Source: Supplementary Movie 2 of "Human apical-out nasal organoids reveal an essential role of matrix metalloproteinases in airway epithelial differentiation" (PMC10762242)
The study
The authors grow human nasal epithelial progenitor cells, taken from nasal tissue of patients with chronic rhinosinusitis, in a hydrogel of collagen type I, alginate and hyaluronic acid. They use the cultures to study how airway epithelium and its surrounding matrix interact during differentiation.

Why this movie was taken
It is part of the basic description of the culture, one of three time-lapse movies covering successive stages. This one covers the differentiating stage, about culture days 11 to 17, after growth medium is replaced by differentiation medium (renewed every 2 days). No inhibitor treatment is mentioned for this movie. It is a single-panel, greyscale, transmitted-light view from a live-cell imaging microscope, with no fluorescent marker. Scale bar 200 µm. The printed clock runs from 1 d 5 h 50 min to 4 d 18 h 50 min; how its zero relates to culture day is not stated, nor is the frame interval.

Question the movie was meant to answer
What happens to the shape, size, position and surroundings of the organoids, if anything, during this stage?

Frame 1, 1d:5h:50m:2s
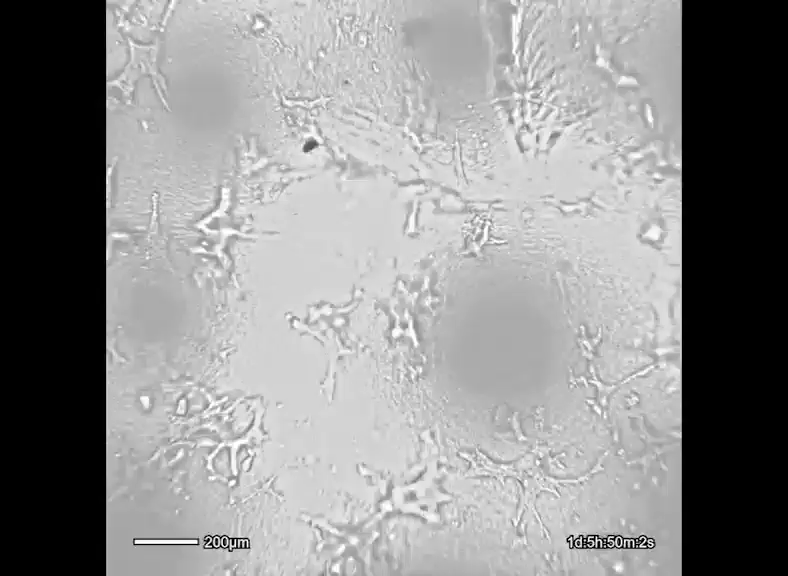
The system is airway epithelium growing inside an artificial matrix. Basal-type progenitors from the nose can self-renew and, in airway cultures generally, give rise to secretory and ciliated cells. Here they sit in collagen I, which cells can bind through integrins, pull on and degrade, mixed with alginate and hyaluronic acid, which tune stiffness and hydration. The switch to differentiation medium should favour specialisation over proliferation, and the movie asks whether the organoids and their matrix also change form. Without markers, contrast shows shape and density but not cell identity.

The epithelium is already branched rather than spherical: multicellular structures roughly 100–400 µm across send tapering arms into the gel, and some arms nearly meet those of neighbours. Such arms suggest that cells have invaded or pulled along the matrix, though one frame cannot show movement. Fine striations, including a fan spreading from one cluster, may be collagen bundles, gel wrinkles or thin cell processes. The blurred dark discs, up to about 400 µm wide, and the smooth areas between them need not be tissue or altered gel. In the same group's film of the earlier growth stage, such zones already lie over gel with hardly any organoids, so they are probably shading from outside the epithelium.

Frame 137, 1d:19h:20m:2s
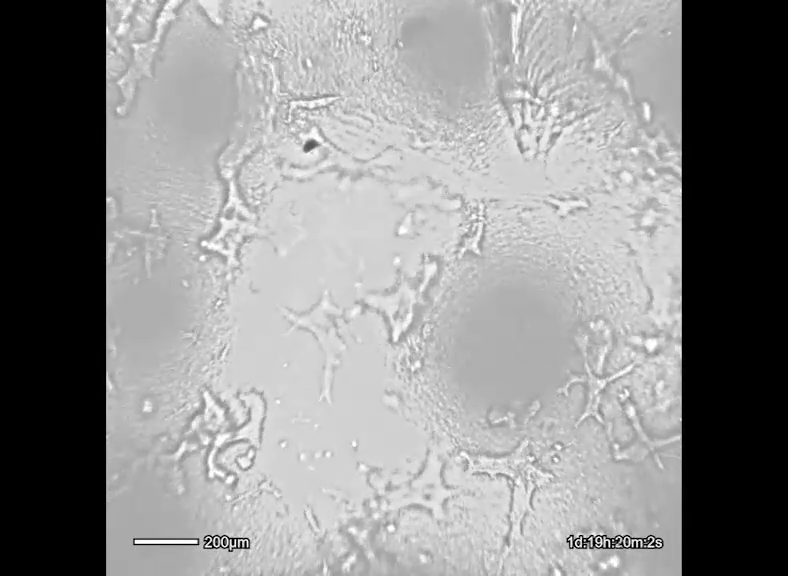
The branched organoids are actively remodelling, and their arms prove to be exploratory rather than fixed. The cluster at the left edge of the smooth area pushes thin processes into it within about five hours, then mostly withdraws them while a thicker arm lengthens upward toward a shaded zone. This extend-and-retract cycle suggests actin-driven protrusions that persist only where adhesion holds, though adhesion is not visible here. In human mammary organoids in collagen, similar back-and-forth movement in branches generates enough tension to reorganise the collagen plastically (PMC8115695).

Beside the largest dark zone, a lobed cluster draws together into a smoother-edged, angular body with one stout arm, as expected if cell–cell junctions and actomyosin tension are tightening it. Its opposite tip ends up at or near the central organoid, but fusion is not established. The central organoid keeps its place and outline while losing its bright, rounded relief; because the outline does not spread, a change in shading or focus explains this better than flattening.

The dark zones and the striated fan largely persist, so the change so far is local reshaping, not wholesale gel collapse.

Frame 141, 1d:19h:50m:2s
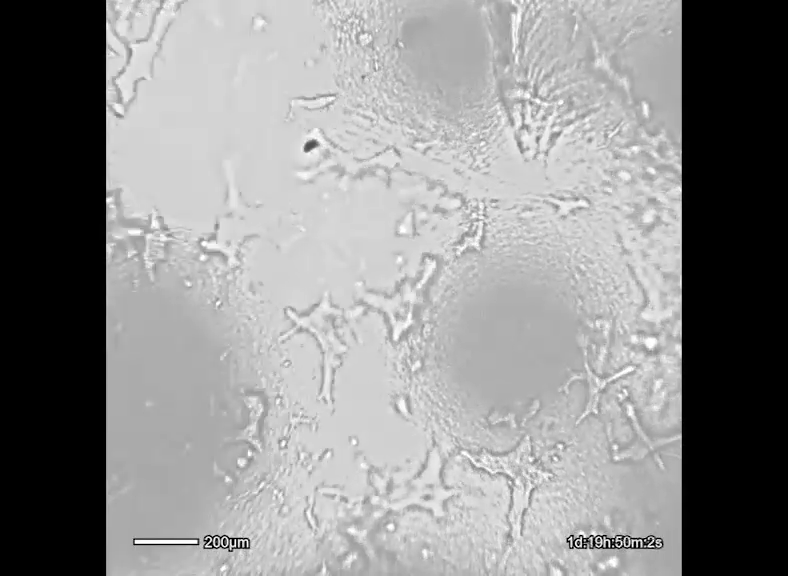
The organoids hold position while the shading around them is abruptly rearranged. Little changes for 20 minutes. Then, within 10 minutes, the dark disc and striations at the upper left give way to smooth ground, and a larger dark zone edged with striations appears over the lower-left cluster. Cells could not migrate or digest matrix over hundreds of micrometres that fast. Gel slipping under cell traction is also unlikely, because the nearby arms keep their places and because similar steps occur in the same group's growth-stage film over gel with hardly any organoids. A shifting fluid layer, bubble or condensation would fit, though the cause is not visible.

The left-edge cluster loses contrast above and the lower-left cluster is partly obscured, so neither can be read as retraction. The central organoid regains crisp outlines without moving, so its earlier fading was optical rather than a change of shape.

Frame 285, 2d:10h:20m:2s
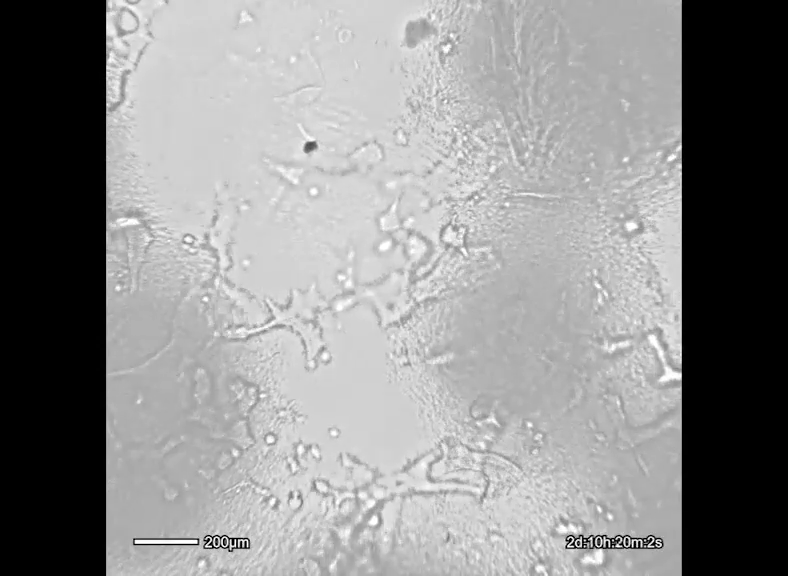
The neighbouring organoids are linking into a network: over 14.5 hours they trade free arms for contacts with each other. The central organoid shortens its downward leg between about 2d:0h and 2d:3h and extends an arm toward the left-edge cluster, which grows down to meet or nearly meet it. The lobed body spreads a thin, granular sheet toward a small neighbour, itself shortening from a rod to a compact body. Below, a T-shaped organoid withdraws its stalk, and by the end its remaining sheet and the adjacent cluster appear continuous. These changes build up over hours, with the leg and stalk shortening under unchanged shading, so they are real remodelling. Stabilised contacts, perhaps cadherin junctions, with contraction of unattached arms could explain this, but true fusion could be overlap in projection.

At about 2d:3h:40m the dark zone at the upper right jumps across the striated fan in a single step of 20 minutes or less, yet the fan keeps its position and orientation as its contrast fades. The smooth areas therefore cannot be read as digested matrix.

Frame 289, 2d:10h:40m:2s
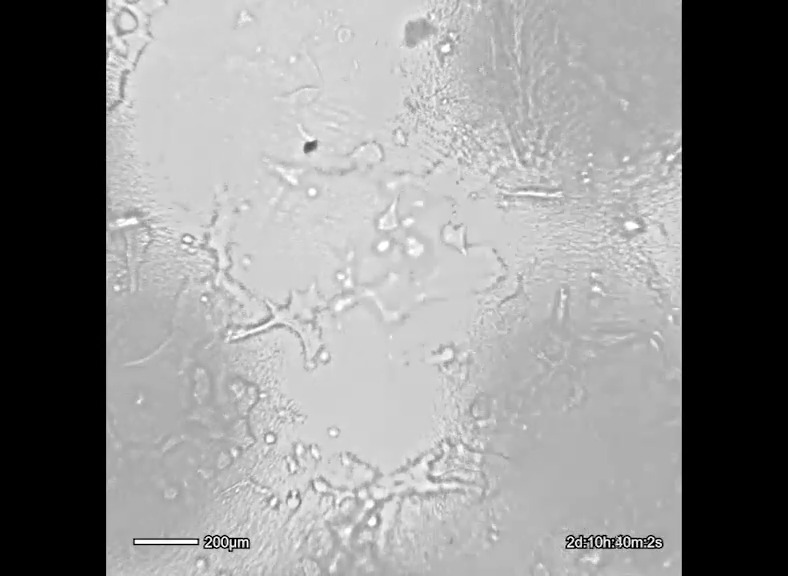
The organoids essentially hold still over these 20 minutes while the optical zones around them are rearranged. The dark zone right of centre gives way to a larger one reaching the lower-right corner, and the smooth area spreads across the right side of the central network. The lobed body there loses its crisp outlines, but its bright core and the small angular neighbour stay put, as does the link toward the left-edge cluster. The branched bright structure at the right edge vanishes under the new dark zone, while a rod and fine parallel lines appear near the former disc. Whole organoids could not dissolve or form that fast, so these are probably existing structures being hidden and revealed.

This strengthens the case for shading from outside the tissue, such as a moving fluid surface, bubble or condensation. The steps have come at irregular intervals of about seven to eight hours, so they cannot all be two-day medium renewals.

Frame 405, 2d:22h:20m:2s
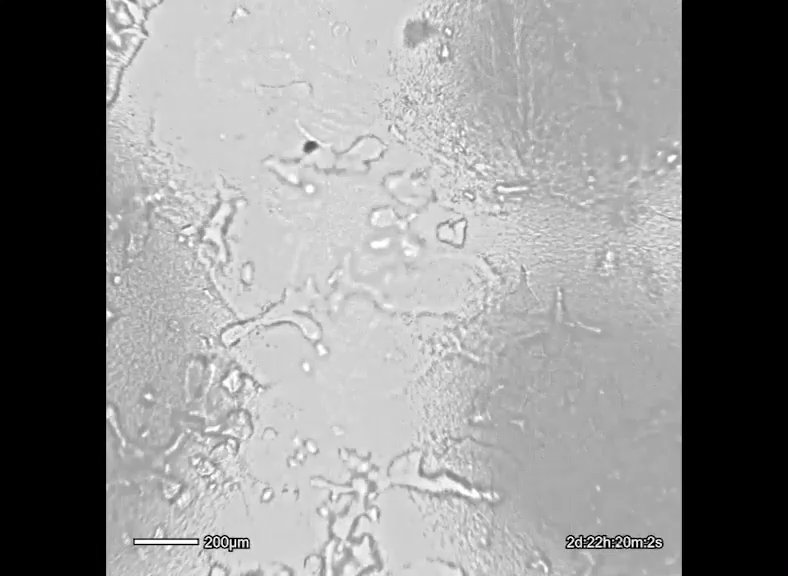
The organoids are now pulling in their arms and compacting, and some of their recent contacts thin out. The central organoid's thin left arm thickens into a rounded club within about four hours, and its lower leg broadens. The left-edge cluster gathers into a short body, with only a fine line still running toward the centre. At the bottom, the strand joining the knobby cluster to the sheet-like organoid narrows from about 2d:16h, is faint by 2d:20h, and ends as a fine thread or a narrow gap. The small angular body also loses its tail and becomes compact. Probably actomyosin tension pulls cells inward wherever junctions or matrix grip are too weak to hold. The linking seen earlier was therefore at least partly transient.

The central organoid's spiky upper edge loses contrast after a shading step at about 2d:19h:30m, but faint tips remain in place, so this is not retraction. The clusters appearing at lower left emerge with the same step, so they were probably revealed rather than newly grown; the strand, however, was thinning before that.

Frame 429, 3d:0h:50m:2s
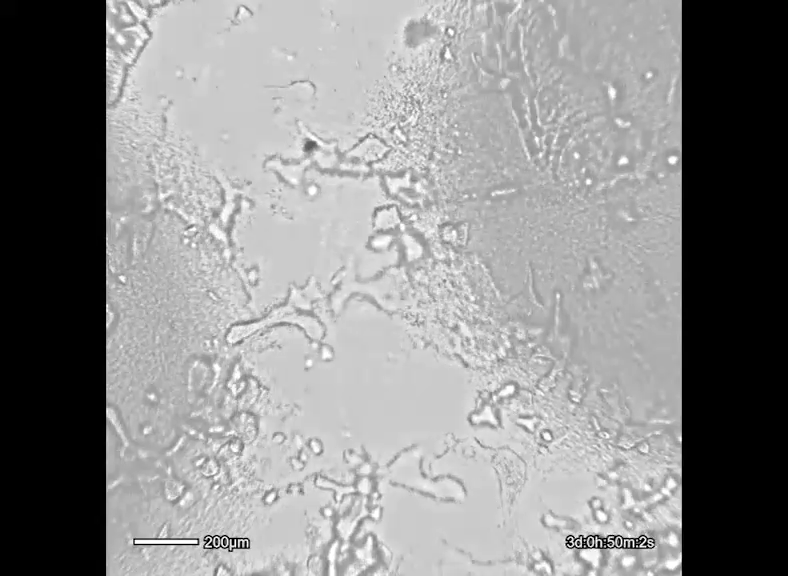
The sheet-like organoid near the bottom withdraws its long arm, continuing the inward pull. Until about 2d:23h its squared-off end abuts a thin, granular veil. By 2d:23h30m a gap has opened, and the arm shortens to a rounded stump, its tip moving back roughly 100 µm by the end. The veil stays behind and keeps a fine tail. This sequence suggests adhesion at the tip giving way, after which actomyosin tension reels the arm in and rounds its end. The veil could be thinly spread cells or a matrix film; its identity, and whether it ever anchored the arm, remain unproven.

Most other organoids hold their places. The crisp clusters at lower right appear within 30 minutes as the dark zone lifts, far too fast for growth, so they were revealed. The central organoid's spiky upper edge becomes sharp again in the same step, in the positions it held before.

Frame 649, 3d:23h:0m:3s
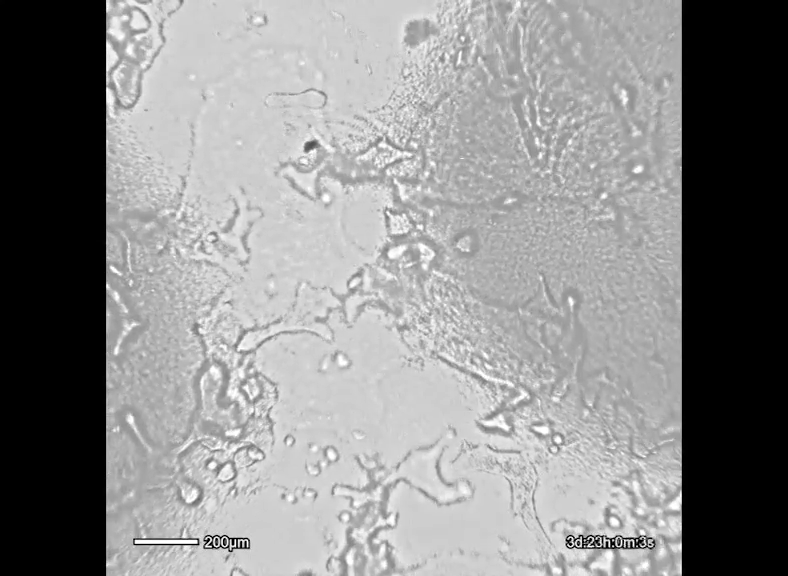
The organoids alternate between local withdrawal and renewed reaching, so their boundaries keep being renegotiated. By about 3d:4h:30m the sheet-like organoid near the bottom is broadly joined to or abutting the knobby cluster and bears a new upper horn. Its stump shortens further at first, then re-extends by roughly 80 µm by about 3d:15h:40m and a little more by the end, part of which may be shared drift of about 50 µm over the interval. A concave edge is left between the two arms. Such an edge fits a contractile rim spanning two adhesive tips, though neither actomyosin nor adhesion is visible. The granular veil that the arm had left meanwhile spreads its upper edge toward the new horn and keeps long, taut borders running down to the lower-right cluster, which makes living, thinly spread cells likelier than inert film.

The left-edge cluster loses its link to the centre by about 3d:5h. The central organoid and the arch beside it close their gap by about 3d:8h–3d:12h and remain apposed, while the lobed body rounds up and the upper organoid draws in its left tip. A long edge emerging late beside the lower-right cluster could be a tensed arm or gel border.

The preceding retraction and separation were thus reversible, not simply progressive compaction; renewed contact still does not prove fusion.

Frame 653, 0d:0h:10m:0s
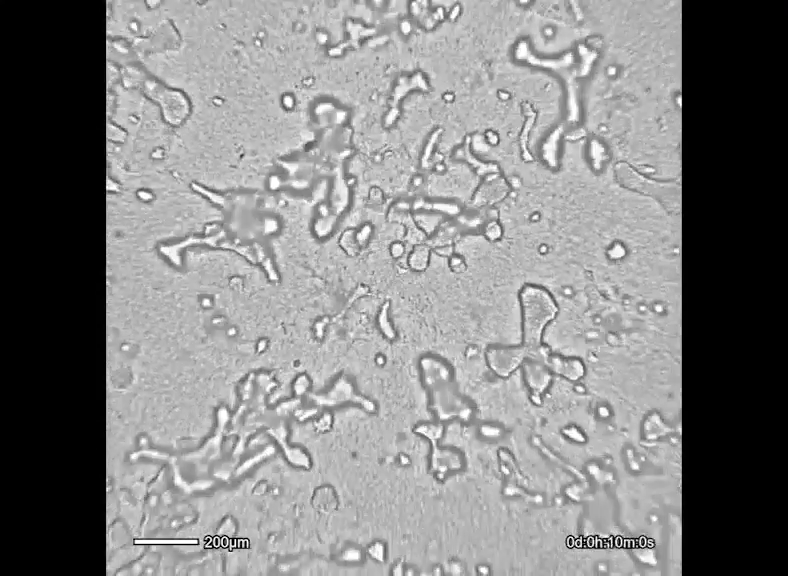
The culture is now seen in a different recording or field: the clock has returned to 0d:0h:10m and no organoid can be matched to the earlier ones. Nothing here follows from the previous note, and the differences cannot be read as development.

In this field the epithelium is again branched, but many arms are thick and blunt with club-shaped ends. They radiate about 400 µm across in the star-shaped organoid, and roughly 800 µm in the lower-left complex, which may be several organoids joined or overlapping. Such ends could be multicellular buds advancing together, or arms rounding under tension; one frame cannot decide. The four-lobed body has smooth edges and an even interior, so it may be thin or hollow. Scattered bodies of about 20–50 µm are probably single cells or small clumps not incorporated into larger organoids.

The surrounding gel looks fairly uniform, without the large dark zones or fan, so those features are not needed for branching.

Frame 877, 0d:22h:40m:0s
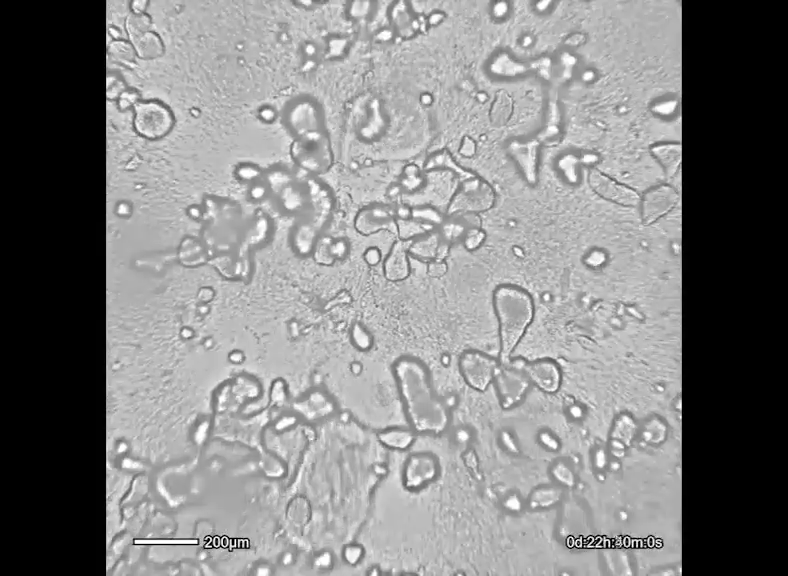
The organoids trade long arms for rounded lobes on narrow necks. By about 0d:4h the lower-left complex has pulled its pointed right arm into a blunt knob. The four-lobed body's upper lobe becomes a balloon, its neck narrowing from about 0d:11h. Near the bottom, a lower lobe separates from the rod-shaped organoid between 0d:15h and the end. The star-shaped organoid shortens its lower arms early and later loses its thin upper spike. Blunt ends therefore form here largely by local rounding, probably from actomyosin tension tightening necks; fluid secreted into lumens could also swell the clear lobes, but neither is visible.

Translucent, angular patches 150–300 µm across traverse the field, one from the right edge toward the top centre, another from the bottom toward the lower-left complex. The first covers about 95 µm per hour at the start and slows to about 50 µm per hour. The patches might be thin cell sheets crawling in another plane, though drifting gel fragments remain possible.

Everything shifts together by about 70 µm, which is stage, gel or culture movement rather than independent migration. From about 0d:21h shading begins to settle over the lower-left complex and blurs part of it.

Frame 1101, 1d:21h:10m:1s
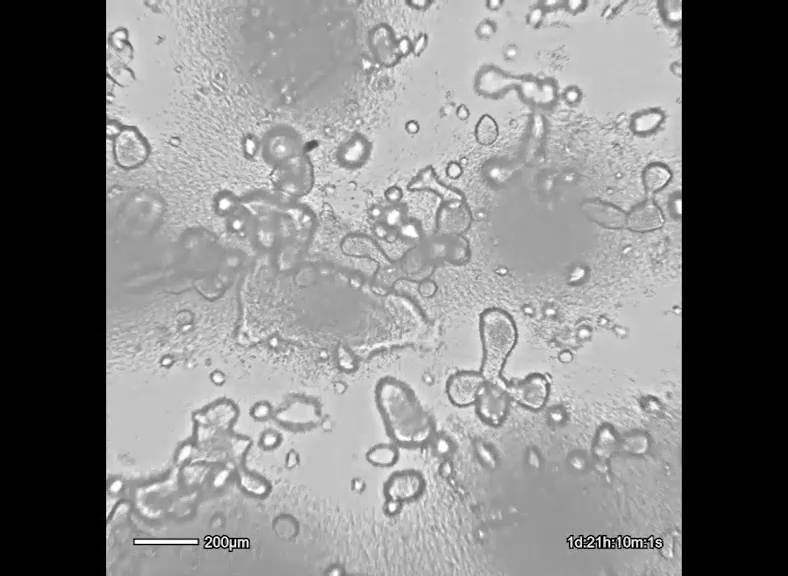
A broad translucent patch, probably a thin cell sheet, travels up from the lower-left complex until about 1d:9h50m and then settles. It covers roughly 40–55 µm per hour, passing a small oval body that stays put and so probably lies in another plane. Once among the middle organoids, its convex lower edge becomes straight to concave between pointed corners, and it ends about 600 µm wide. Directed travel followed by arrest favours a crawling epithelial sheet over a drifting gel fragment. The concave edge would suit actomyosin tension between adhesive corners, though neither is visible.

The organoids themselves change more slowly. The four-lobed body keeps its lobes, but its upper neck widens again, so the earlier narrowing was not progressive pinching. A pair at the right edge rounds into a balloon on a neck. The whole culture drifts by about 60 µm, and organoids above the sheet move some 30 µm farther down than those below, so the rows close up slightly. Traction on a shared gel could do this, but no force is measured.

Dark zones here hold position for about 15 hours, and one comes to lie over the settled sheet after 1d:13h40m; their cause remains open.

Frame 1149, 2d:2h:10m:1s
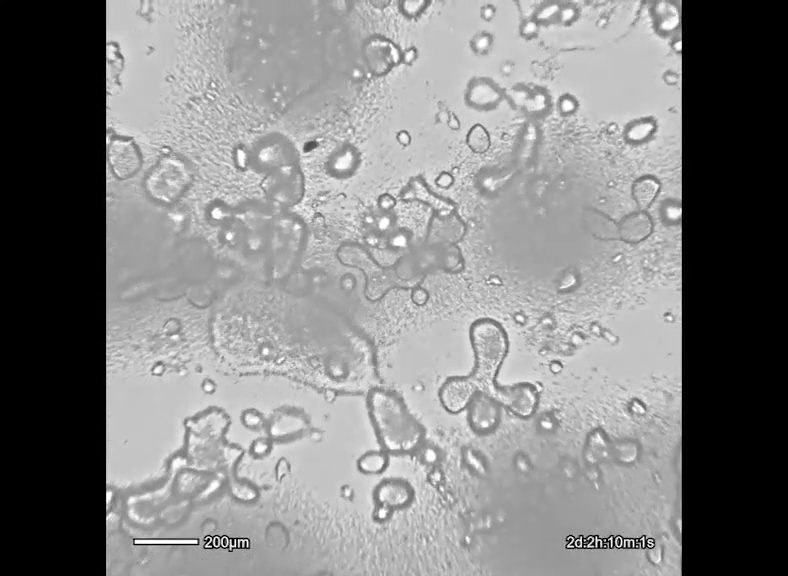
The translucent sheet starts moving again, now back down toward the rod-shaped organoid. After correcting for a shared drift of roughly 40 µm, its lower edge advances nearly 100 µm in five hours and changes from concave to convex. Its right corner shifts down and inward, meeting the rod's top by about 2d:1h10m. The sheet slides past a small oval body that holds still, so they probably lie in different planes and the contact with the rod may be only overlap. An edge that bulges ahead while the trailing side follows suggests lamellipodial crawling with repolarisation; crawling at convex edges and contractile cables at concave ones are known from other cell sheets (PMC10482382). Passive sliding is not excluded. The sheet's arrest was thus only a pause, and its upper edge now crosses the dark zone, which stays behind and so is probably not part of it.

A compact, angular cluster also emerges from the shaded area at left and moves against the drift, about 120 µm relative to its neighbours at roughly 27 µm per hour. Its outline is clear of the shading for the last three hours and still advances, so this is true movement. Collective crawling could drive it; so could outward-facing cilia, which propel other airway organoids in suspension (PMC9089294), but neither is visible. Most lobed organoids keep their form.

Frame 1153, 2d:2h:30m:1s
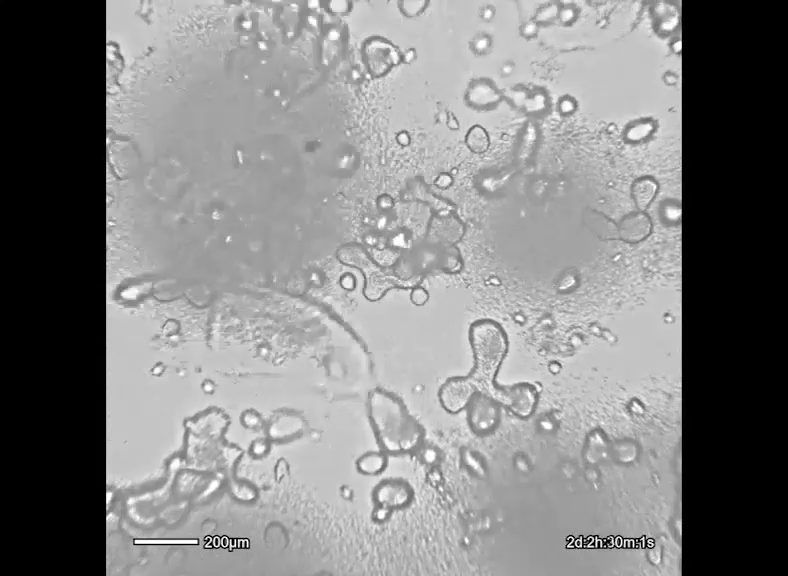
The organoids essentially hold still over these 20 minutes while the dark zones on the left rearrange. The stacked lobed organoids at upper left lose their outlines under a zone roughly 600–700 µm across. Their brightest cores and the neighbouring rounded cluster remain faintly visible in place, so the epithelium is masked rather than dissolved or collapsed. Organoids at the top edge and an elongated body at the left become clear where shading lifts, too quickly to have grown there. The translucent sheet keeps its right-hand arc and its contact or overlap with the rod-shaped organoid. Its lower margin fades along with a small body nearby, so this is not evidence of retraction.

A shifting fluid surface, bubble or condensation outside the tissue could cause this, though the source is unproven. The cluster's travel in the preceding hours is not put in doubt, because it advanced with its whole outline already clear of shading.

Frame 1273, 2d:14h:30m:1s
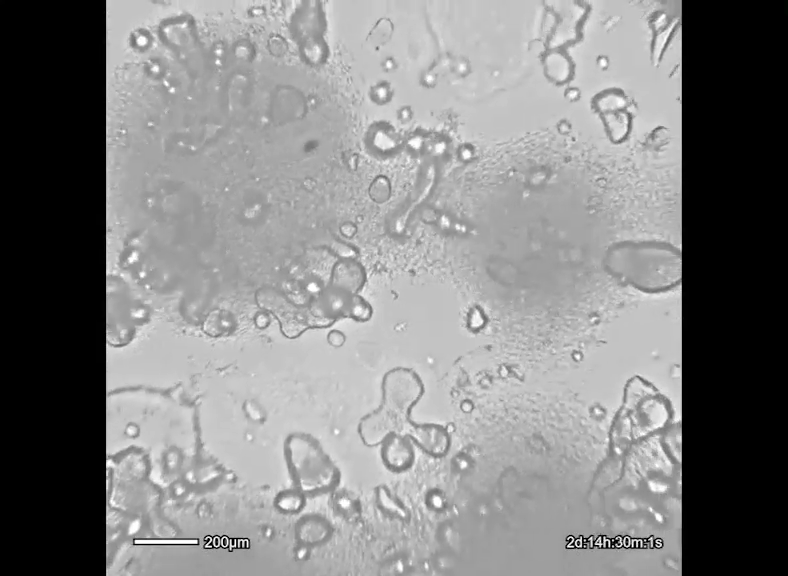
The translucent sheet reverses course, crawling away from the rod-shaped organoid and back toward the lower-left complex. Its edge leaves the rod by about 2d:6h20m, so that contact was not lasting adhesion. Relative to the organoids, its right margin moves roughly 300 µm over 12 hours. Its convex front squares off by about 2d:8h30m, with straight to slightly concave sides meeting at corners, which suggests actomyosin tension between adhesive points. A pale oval body at the margin is left behind, while a clear lobe beside the complex turns angular as the edge reaches it, perhaps by pulling or only by overlap.

Under the shading, the compact cluster keeps closing on the stacked organoids at about 20 µm per hour until at least 2d:9h30m, so its migration persists. Most other organoids keep their form but drift together by about 250 µm, from roughly 10 µm per hour at first to nearly 60 µm per hour in the last two hours; the large bodies at the right were carried into view.

The dark zones and the dark speck stay put as the organoids drift, so they probably lie outside the gel. The organoids are therefore moving beneath a fixed pattern, and whether stage, gel or tissue moves is not settled.

